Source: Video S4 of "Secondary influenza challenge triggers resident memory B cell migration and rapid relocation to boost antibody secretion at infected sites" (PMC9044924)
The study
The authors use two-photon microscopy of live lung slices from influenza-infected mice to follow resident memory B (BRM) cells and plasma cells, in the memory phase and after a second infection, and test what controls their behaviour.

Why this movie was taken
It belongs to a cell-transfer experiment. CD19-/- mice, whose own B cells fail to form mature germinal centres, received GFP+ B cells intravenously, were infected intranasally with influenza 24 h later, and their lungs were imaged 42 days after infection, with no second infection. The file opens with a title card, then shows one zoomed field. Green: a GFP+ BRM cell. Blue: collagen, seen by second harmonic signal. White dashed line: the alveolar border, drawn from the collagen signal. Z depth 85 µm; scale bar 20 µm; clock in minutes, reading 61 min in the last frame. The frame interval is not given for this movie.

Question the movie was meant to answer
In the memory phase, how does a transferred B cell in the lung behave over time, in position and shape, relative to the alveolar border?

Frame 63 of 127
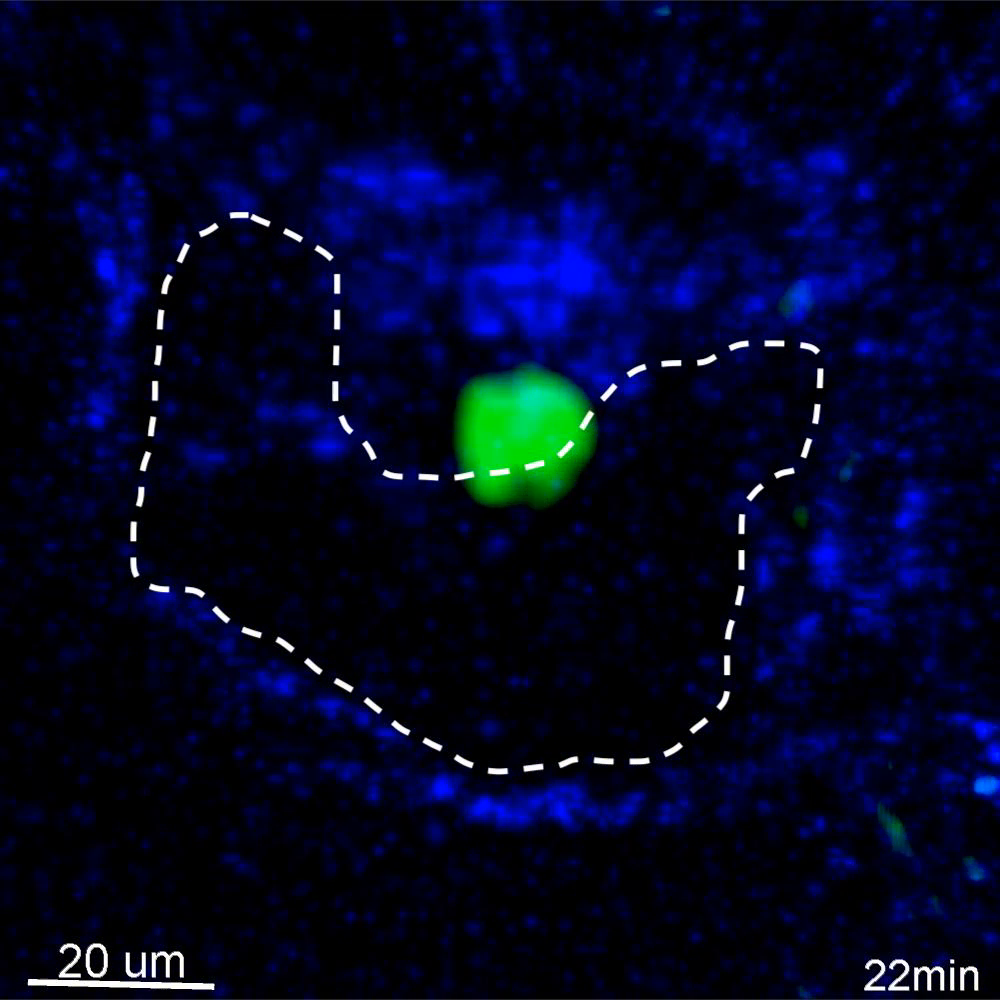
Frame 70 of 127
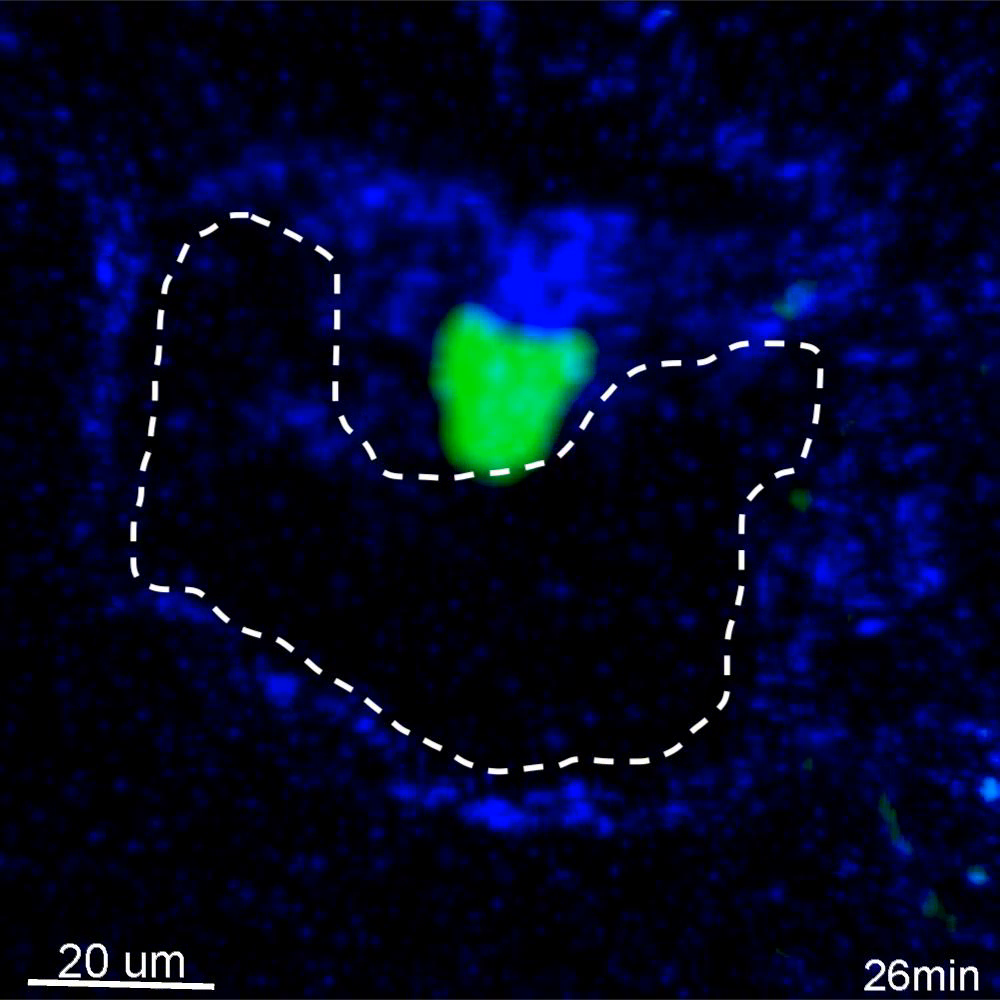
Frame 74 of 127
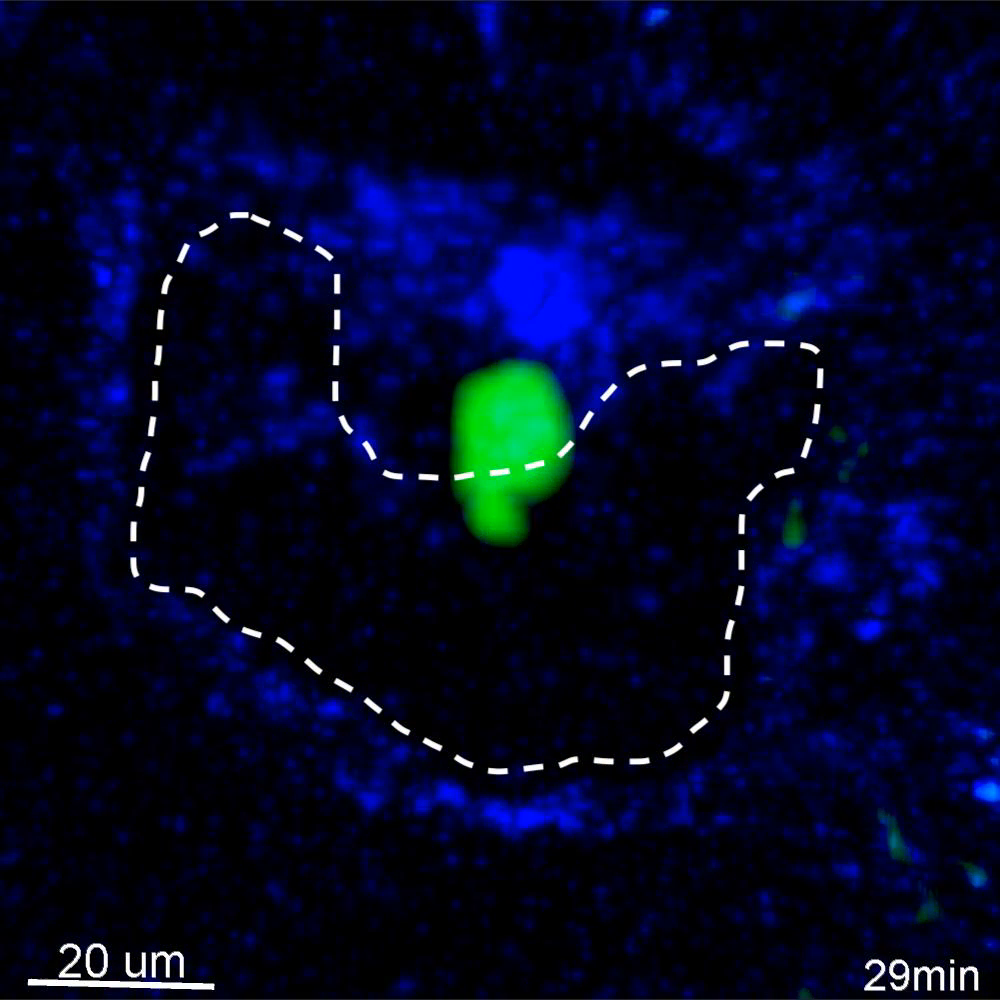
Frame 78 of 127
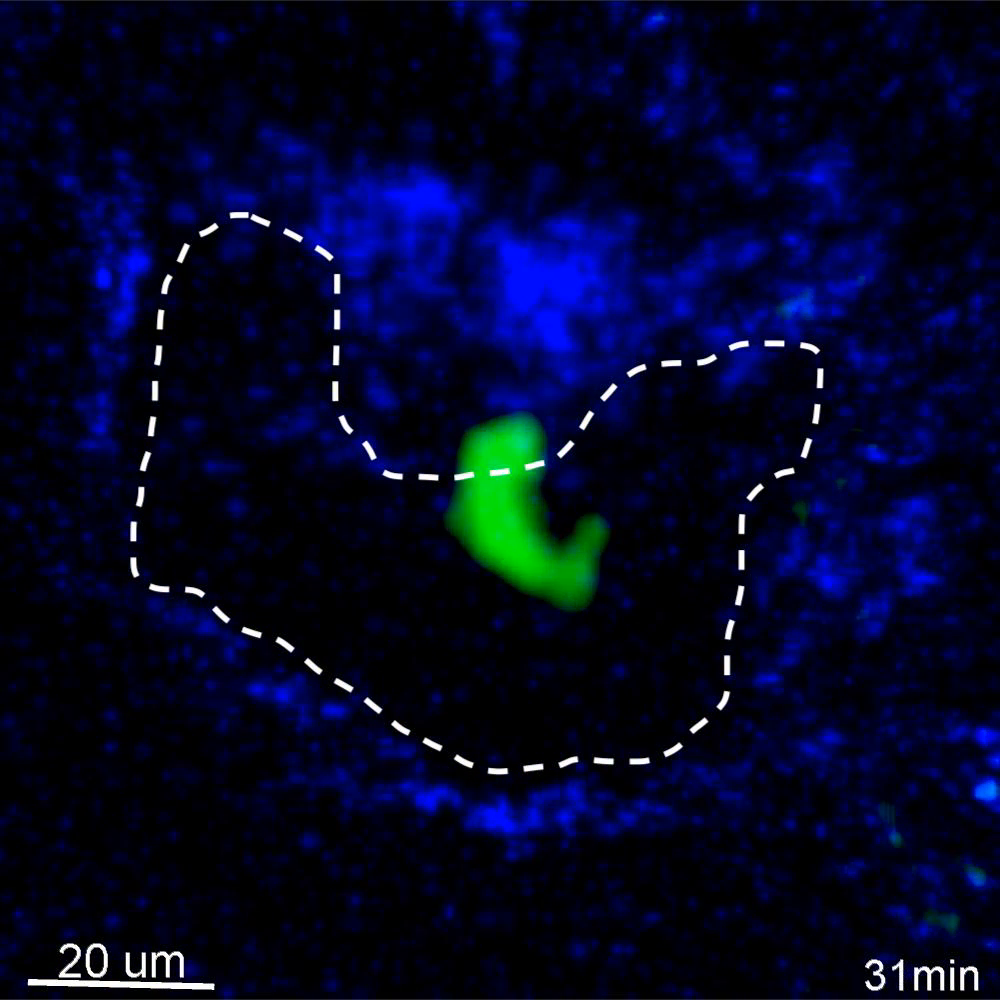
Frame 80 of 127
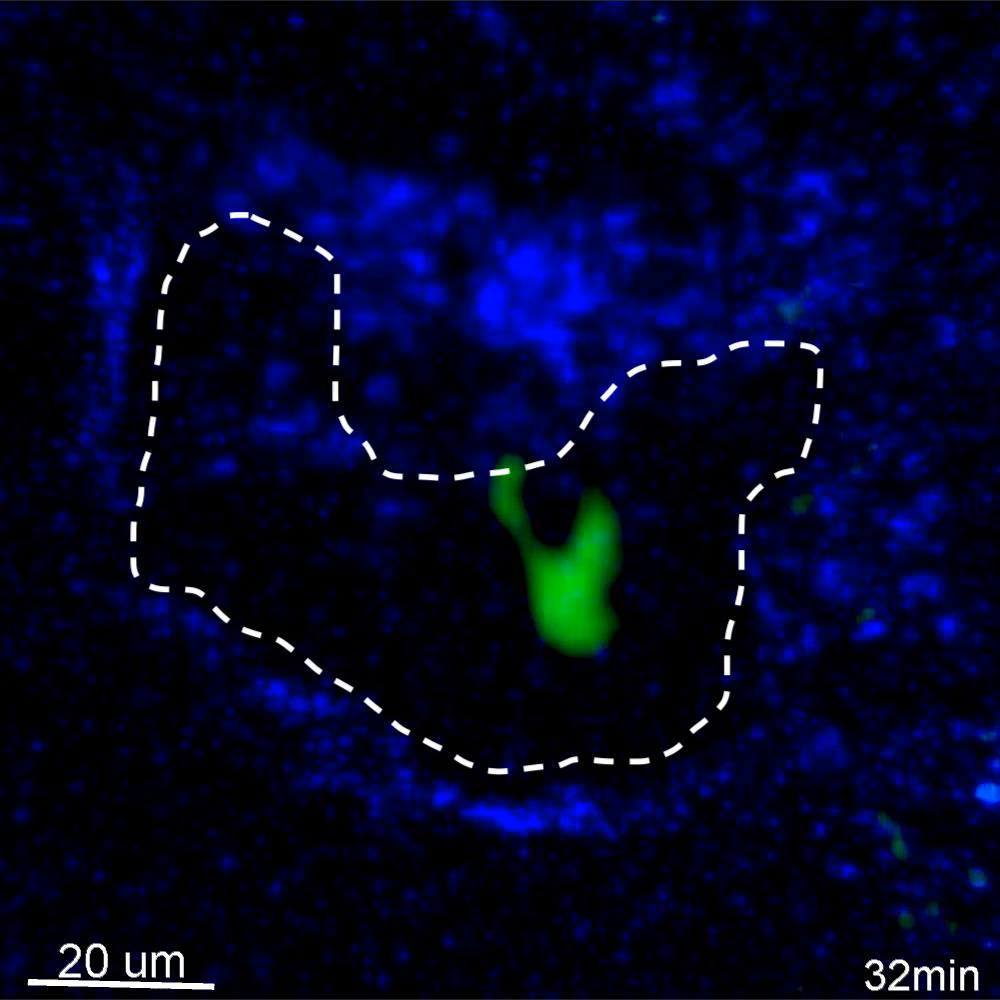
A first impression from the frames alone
Successive long arms bend along nearly the same curved path, suggesting an unseen track. Seen: the long arms at 17, 30 and 54-55 min (frames 55, 76, 115, 116) leave the border at nearly the same place and bend in the same direction. At 31 min (frame 78) the arm bends farther the same way into a hook. The cell fully rearranges between these arms. Inference: an arm in free airspace or uniform gel need not repeat a path, so the cell may be following a thin septum, capillary, matrix ridge or fixed chemical track that gives no signal here. This bears on the main open point, airspace entry versus crawling on a hidden wall. Counter-evidence: the fingers at 5 and 14 min (frames 36, 51) are fairly straight, and one cell gives few repeats. A built-in turning bias of the cell could look similar.

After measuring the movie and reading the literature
Arms share a bend, not clearly a track
In one memory B cell in one lung slice, all three long arms picked out bent the same way from about the same place, but only the first two lay on the same line and the first swung sideways into its bend, so the movie does not show that the cell follows a fixed hidden track.

What could not be tested comes first. Whether the arms share a path in depth, and whether an unlabelled septum or vessel lies under them, needs the original stack and stains. This is one cell in one movie, and none of the four other movies opened can test a repeat; the only other zoomed cell elongates in 18 of 107 frames, without a series of arms.

The bends are real. A transferred memory B cell sits on a blunt peninsula of alveolar wall and pushes long arms past the drawn border. All three arms chosen by the first reader (frames 53-55, 75-77, 114-116) tilt or bend to image right. Narrow fingers start within 1.7 µm of each other, though under a body whose left edge hardly moves, so the site may belong to the cell or the tissue; other exits also occur. The hook at 77-79 is real and leads into nearly the whole cell moving past the border.

The shared path holds for one of three pairs. The first two arms coincide to 0.67 µm; the third lies 2.3-2.4 µm away, although its shape matches to 0.35-0.84 µm once shifted. I rechecked with five local collagen references. The first pair stays together in all five. The third arm stays about 2 µm away in four, including the patch around the cell, but only 1.0-1.3 µm away with the faint left wall, the poorest match. So its displacement is likely, not certain.

The first arm was straight at 50-51, swung 2.5 µm sideways, then straightened at 56, unlike growth along a rail; the second and third were bent as they lengthened, as a rail predicts. A 100-frame collagen average shows no ridge under the arms while revealing a faint true wall, but cannot exclude a collagen-poor structure.

The airspaces had been filled with agarose, so 'free airspace' is not the right comparison. My preferred reading (about 55%, inferred) is that this anchored cell reuses one side of its body and a similar curved posture under loose confinement. A similar bend precedes any crossing. A hidden structure keeps about 15%, projection about 12%.

The source describes only alveolar probing and surveillance; Figures 2 and 5 and supplement pages 5 and 7 show no arm-path analysis. Recurrent protrusion sites are known in other amoeboid cells (PMC7465517). What remains is a single, unexplained example.

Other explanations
1. Fixed hidden structure (septum, capillary, ridge), about 15%. For: A-B overlap under every registration, same bend sign, repeated exit zone, B and C bent while lengthening, and C offset only about 1 µm with the left-wall reference. Against: C offset about 2 µm in 4 of 5 patches, swing of A, unbent arm at 90-94. No collagen ridge in a 100-frame cell-masked mean (arm zone 9.4; other lumen 8.9, 11.1, 7.8; wall 102.6), where a faint real wall does show; a collagen-poor structure is not excluded.
2. Projection: arms at different depths or on a sloping wall only look alike, about 12%. The movie is a rendered stack, z-step up to 3 µm. Arm/body brightness is 0.92-0.94 in A, 0.77-0.79 in B, 0.73-0.95 in C, and the cell dims to 123 by frame 118. Weak depth proxy, so it cannot be tested here.
3. Path made by the cell itself (footprint or cleft at the gel wall), about 10%. For: known in vitro; A-B overlap. Against: as for 1; no matrix label.
4. Strong built-in handedness, about 5%. Against: mixed signs elsewhere (-1.7, -5.1) and same > mirror in only 45% of random frame pairs.
5. Drift, duplicated frames or mask error as the source of the bends, about 3%: frames differ and bends are visible unprocessed.

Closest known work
Nearest: PMC7465517 (opened), review of amoeboid cells, mainly Dictyostelium: new pseudopods start near earlier ones, with positional memory. Same: protrusions recurring at one place on a cell without a track. Differs: not B cells or lung. Left as new: only this example in one lung memory B cell, and the matching bend of three arms.
PMC9044924 (opened): the source; alveolar probing by the same cell type, no arm-path comparison.
PMC8257581 (opened): MDCK cells on micropatterns retrace deposited footprints. Differs: epithelial, 1D/2D, whole-cell motion.
PMC5647329 (opened): effector T cells in inflamed mouse lung explants move back and forth or straight, guided by vasculature. Differs: T cells, whole-cell tracks, labelled vessels.
PMC8437435 (opened): neutrophils reuse endothelial exit sites. Differs: endothelium, several cells.
PMC2668753 (opening only): ordered pseudopods without cues.

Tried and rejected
Global drift or repeated frames as cause. Local tissue shear as cause of the C offset: removes about half or more of it in 1 of 5 patches, little in 4 of 5, so weakened, not excluded. Hidden collagen ridge. Permanent handedness. A hidden wall along the arms' left edge: the cell spreads left of it at frames 86-96. S2B as a repeat: too few elongations, no series of arms. Toy null: depends on my assumed angle range.

